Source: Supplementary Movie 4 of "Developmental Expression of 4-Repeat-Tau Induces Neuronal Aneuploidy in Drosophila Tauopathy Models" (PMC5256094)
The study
The authors express human Tau isoforms with three (3R) or four (4R) microtubule-binding repeats in Drosophila, during development or only in adults, and examine cell division in neuronal progenitors and the later state of the neurons.

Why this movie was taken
It is one of several live recordings of mitosis in Tau-expressing third-instar larval brains, to be compared with wild type. Human 4R-Tau (2N4R) is driven by the panneuronal Elav-Gal4 driver. The filmed cells are described as ganglion mother cells. Jupiter:GFP reports microtubules and Histone:RFP reports DNA. The display colours are not stated; in the frames round nuclei look green and fibres look red, so the colours are probably swapped (green DNA, red microtubules), but this is unsure. Single panel, confocal; the arrow marks the cell of interest, already in mitosis at the start. The printed clock runs from 0.00 to 25.74 min over 79 frames, about 20 s apart. Scale bar 5 µm.

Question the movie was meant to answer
How are the microtubules and chromosomes of the marked cell arranged, and do they change over the recording?

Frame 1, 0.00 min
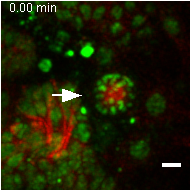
The larval brain makes neurons through neuroblasts, which bud off ganglion mother cells that normally divide once into two neurons or glia. In a normal division, two centrosomes separate with the help of kinesin-5, a bipolar spindle captures sister kinetochores from opposite poles, and anaphase starts once the spindle checkpoint is satisfied. Tau binds and stabilises microtubules, and in other fly tissue excess Tau inhibits kinesin-5 and gives monopolar spindles (PMC4833329), so the movie probes whether a 4R-Tau-expressing progenitor can build a working spindle.

The marked cell is in a prometaphase-like state, its short, compact chromosomes set in a circle around and over a central mass of Jupiter-labelled microtubules (taking the colours as swapped). No two poles are visible. This fits a monopolar spindle, whose poles either never separated or came back together, but a bipolar spindle seen end-on could look similar; later frames may separate these.

The figure spans about 11 µm, more than twice the 4-5 µm plate of the wild-type ganglion mother cell filmed in the same study, and this one plane resolves about 24 chromatin bodies. A diploid fly cell has eight chromosomes, whose separate arms and sister chromatids could also give some twenty bodies, so the count alone does not settle ploidy. The cell's in-plane histone signal, however, is roughly six to twelve times that of nearby interphase nuclei. The cell is therefore probably polyploid, perhaps after an earlier failed division. Nearby, neurons with uncondensed nuclei send out microtubule-rich bundles, probably neurites, while compact, intensely histone-labelled bodies may be dying cells' nuclei.

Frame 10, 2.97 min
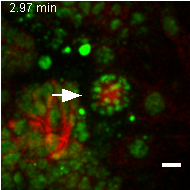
The marked cell stays in its prometaphase-like state. Over these three minutes its chromosomes neither gather into a plate nor separate, and the central Jupiter-labelled microtubules do not resolve into two poles. Most chromatin bodies keep their places around the microtubule mass, including the elongated one lying across it, with only small shifts. Such steadiness suggests chromosomes held in a force balance: in other monopolar spindles, kinetochore fibres pull inward while chromokinesins and growing microtubules push the arms outward. Whether Tau-stabilised microtubules contribute here cannot be read from these markers.

The interval does not yet show arrest, since normal fly progenitors also spend several minutes in prometaphase, and an end-on bipolar spindle could still look like this. Sister chromatids evidently remain together as far as can be resolved, consistent with an unsatisfied spindle checkpoint. The neighbouring uncondensed nuclei and microtubule bundles persist, so nothing suggests general tissue collapse.

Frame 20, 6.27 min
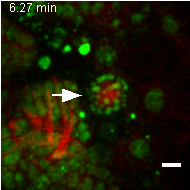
The marked cell still holds its prometaphase-like arrangement and shows no progress toward anaphase. Its condensed chromosomes stay around the Jupiter-labelled microtubule mass, with the elongated body and a few others still lying over it, and no second pole emerges. Some peripheral chromatin bodies look smaller and those along one edge run together into an arc, but neighbouring nuclei change outline too, so a slight shift of the optical plane is likelier than decondensation or sister separation.

The cell has now spent over six minutes in this state, plus an unknown time before filming. In wild-type fly neuroblasts, nuclear envelope breakdown to anaphase takes roughly ten minutes, so this suggests delay without proving arrest. The persistent microtubule mass does show that the cell has polymerised microtubules; the likelier defect is in organising them into two poles. A polyploid cell's chromosome rosette around an end-on bipolar spindle remains possible, since a single plane cannot exclude poles above and below.

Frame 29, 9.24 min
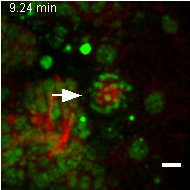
The marked cell remains in its prometaphase-like state, now for more than nine minutes, with no metaphase plate, second pole or anaphase. Its Jupiter-labelled microtubules still occupy the centre, though more patchily, and one chromatin body persists among them. Around them, the condensed chromosomes now appear as longer curved segments, with one protruding slightly from the rim. This emerges gradually as neighbouring nuclei and the neurite bundle also change profile, so the optical plane has probably shifted and now cuts chromosome arms lengthwise, or merges adjacent chromosomes.

If so, chromosomes surround the microtubules at a similar radius in a slightly different plane. That mildly favours a shell around a single microtubule focus over a thin metaphase rosette seen end-on, but the depth of the shift is unknown. Arms running along the rim, rather than pointing outward, would not be the simplest monopolar pattern. Continued condensation without separation fits an active spindle checkpoint, which these markers do not report directly.

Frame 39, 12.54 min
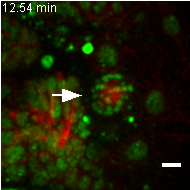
The marked cell is still held in its prometaphase-like state at 12.5 minutes. Even without the unknown time before filming, that exceeds the roughly ten minutes wild-type neuroblasts need from envelope breakdown to anaphase, so a mitotic delay is now well supported, though permanent arrest is not.

The Jupiter-labelled microtubules remain one central mass with no second focus, and the chromosomes keep the same radius around it, as expected if inward and outward forces still balance. The arc along one side of the rim now resolves into separate bodies, some pointing inward, and a line of chromatin runs from the microtubule mass out to the rim. The rim-parallel arms noted earlier were therefore probably partly neighbouring chromosomes blurred together, which weakens that objection to a monopolar array. The line could be one long chromosome or several in a row.

No sister separation or decondensation is visible, so the cell has probably neither entered anaphase nor slipped out of mitosis. A spindle seen end-on remains possible.

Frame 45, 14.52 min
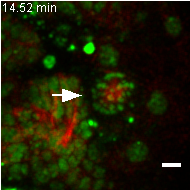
The marked cell stays in its prometaphase-like state at 14.5 minutes, with no plate, second pole or anaphase, so the delay lengthens. Its chromosomes keep the same radius around the Jupiter-labelled microtubules, which gradually look weaker and more broken up as several small chromatin bodies become visible among them. Neighbouring nuclei and the neurite bundle also drift, so the optical plane has probably moved into chromosomes lying above or below the microtubules; partial microtubule loss is possible but less likely, since the chromosomes have not collapsed inward or scattered.

Chromatin over the centre as well as around the rim fits a shell surrounding one microtubule focus slightly better than a hollow rosette seen end-on, though a crowded polyploid plate could also fill its centre. The chromatin line noted at 12.5 minutes now looks interrupted, suggesting several chromosomes in a row rather than one long one. The bodies remain compact, giving no sign of mitotic exit.

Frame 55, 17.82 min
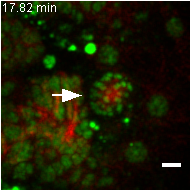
The marked cell is still in its prometaphase-like state at 17.8 minutes, and its overall geometry is unchanged. Its condensed chromosomes keep their radius around one Jupiter-labelled mass, with no plate, second pole or anaphase. That mass remains distinct throughout the interval, which argues against the progressive microtubule loss considered at 14.5 minutes; the patchiness was more likely chromosomes overlying it.

The curved chromatin segment along one edge gradually resolves into several compact bodies, so it was probably adjacent chromosomes seen merged, although a small focal drift also contributes. The rim now reads as many separate chromosomes, with an inner set overlapping the microtubules, which supports polyploidy. Microtubule signal reaches between these inner bodies in a roughly star-like pattern, as a single aster would produce, but a crowded bipolar spindle viewed end-on is still not excluded. The separating bodies do not move apart as two groups, so they are not evidence of sister separation.

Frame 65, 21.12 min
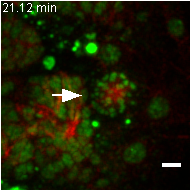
The marked cell is still held in its prometaphase-like state at 21.1 minutes, about twice the usual wild-type neuroblast time to anaphase, with no plate, second pole or sister separation. Its Jupiter-labelled microtubules remain a single mass, and the star-like pattern persists, with short arms reaching between the inner chromosomes toward the rim at the same bearings throughout the interval. These arms do not simply mirror the overlying chromatin, so they are probably microtubule bundles, perhaps kinetochore fibres, spreading from one focus. That modestly strengthens the monopolar reading, although a bipolar spindle seen end-on could also show radial arms.

Along one side of the rim, small chromatin bodies run together into a fainter, smoother arc, while those on the opposite side stay as bright, separate bodies. Neighbouring nuclei and the compact, possibly dying bodies also change profile, so the plane has probably moved off the chromosomes on that one side rather than the chromosomes fusing or decondensing there. Elsewhere the chromosomes stay compact at a similar radius, giving no sign of mitotic exit.

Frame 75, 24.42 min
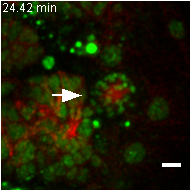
The marked cell remains in its prometaphase-like state at 24.4 minutes, near the end of the recording, with no plate, anaphase or return to an interphase nucleus. Its Jupiter-labelled microtubules stay one mass of nearly constant size, about 5.5 by 4.4 µm across its brightest part. The mass is slightly elongated, as it was at 21.1 minutes, but its ends do not resolve into two poles.

The radial arms persist. Two are especially distinct: they leave the mass on the same side and reach between or up to the outer chromosomes, at almost the same bearings as before. Bundles that hold their direction for minutes while the chromosomes shift in and out of focus are probably real microtubule fibres, perhaps kinetochore fibres linking the central focus to outer chromosomes, rather than gaps between overlying chromatin.

Chromosomes stay crowded and compact along one side of the rim. Opposite them, the faint arc breaks up again into separate, slightly dimmer bodies, as a tilted or shifting section would produce. The prolonged delay best fits a polyploid cell with a monopolar-like spindle, although an end-on bipolar spindle and Tau's direct role remain untested here.

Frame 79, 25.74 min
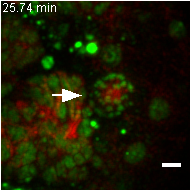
The marked cell ends the recording as it began, in a prometaphase-like state after more than 25 minutes with no plate, second pole, anaphase or mitotic exit. Its chromosomes form a nearly complete ring, because the dimmer bodies along one side of the rim again line up as an arc; that side therefore changed with focus, not through chromatin loss. The Jupiter-labelled mass looks a little more compact, stays only slightly elongated and still shows no pole at either end.

The chromosomes read as two tiers, an inner set over the microtubules and an outer set beyond the bright mass, with weaker Jupiter signal between them. On one side microtubule bundles still bridge this zone, so some outer chromosomes are probably attached to the central focus. The others may be arms pushed away from it, chromosomes on fibres too thin to detect, or chromosomes not attached.

The movie thus supports a prolonged mitosis in a probably polyploid cell, most simply with a monopolar spindle. In the study's wild-type recording, a ganglion mother cell builds a spindle with two bright poles and a compact plate and enters anaphase about eight minutes after its chromosomes condense, so this cell is clearly abnormal beside it. Depth sections and centrosome and kinetochore markers would be needed to exclude an end-on bipolar spindle, and many matched cells to attribute the defect to 4R-Tau, because a neighbour in another Tau-expressing brain divides normally.

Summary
Fly neural progenitors must separate their centrosomes and build a bipolar spindle before sister chromatids can be pulled apart; the spindle checkpoint normally delays anaphase until kinetochores are properly attached. The marked 4R-Tau-brain cell is already in a prometaphase-like state at 0.00 min, with many short, compact chromosomes in a circle around one central Jupiter-labelled microtubule mass (taking the colours as swapped). It keeps this arrangement at 6.27, 14.52 and 21.12 min and to the end at 25.74 min, with no plate, second pole, anaphase or mitotic exit. Changes in the rim chromosomes are best explained by drift of the optical plane; radial microtubule arms become clear by about 14 min and then persist. Wild-type neuroblasts reach anaphase 9.6 ± 1.6 min after nuclear envelope breakdown (PMC4058087), and the study's wild-type ganglion mother cell takes about eight minutes from condensation, so mitosis here is delayed. Permanent arrest is not shown: another Tau-expressing cell in the study left mitosis only after almost two hours. The stable radius suggests balanced inward and outward forces, and the absence of exit fits an active checkpoint, though neither was measured. Chromosome number and amount suggest polyploidy. Neighbouring interphase nuclei and neurite-like bundles persist.

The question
The marked cell's microtubules form one central mass about 5 µm across, and its chromosomes surround this mass as a ring or shell about 11 µm across, with some over the microtubules. This circular arrangement does not change materially over 25.74 min: 0.00, 6.27, 14.52, 21.12 and 25.74 min show it. Arms that radiate at nearly constant bearings from about 14 min to the end are the most suggestive of a single aster. The movie answers clearly that the cell neither aligns nor separates its chromosomes. It answers only partly how the spindle is built: monopolar is the simplest reading, but poles above and below the plane are not excluded. If it is monopolar, the poles may never have separated or may have collapsed together, since a centrosome recording from another Tau-expressing cell in the study shows the two centrosomes separating and approaching again. The movie cannot by itself attribute the defect to Tau, and at least one cell in another Tau-expressing brain divides normally.

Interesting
First, the cell is probably polyploid (fairly confident). About 24 chromatin bodies lie in one plane; separate arms and sisters of a diploid set could reach about that number, but the in-plane histone signal is roughly six to twelve times that of nearby interphase nuclei, whereas the wild-type metaphase plate is within about twofold of its neighbours. An earlier failed division could explain this; chromosome-specific FISH, centromere and centrosome counts, and longer recordings would test it.

Second, the chromosomes form two tiers at 25.74 min, separated by a zone of weaker Jupiter signal that microtubule bundles bridge on one side. Some outer chromosomes are therefore probably attached, while others could be arms pushed outward, or weakly attached or unattached chromosomes (low confidence, one plane). Depth stacks with kinetochore and Mad2 or BubR1 markers would distinguish these, and depleting the chromokinesin Nod would test outward pushing.

Third, compact, intensely histone-labelled bodies lie near the marked cell throughout, and small ones cluster differently between 14.52 and 25.74 min. They may be dying cells' nuclei or engulfed debris (moderate confidence for death, none for a link to failed mitosis). Cleaved-caspase and glial markers, lineage tracing and matched controls would test this.

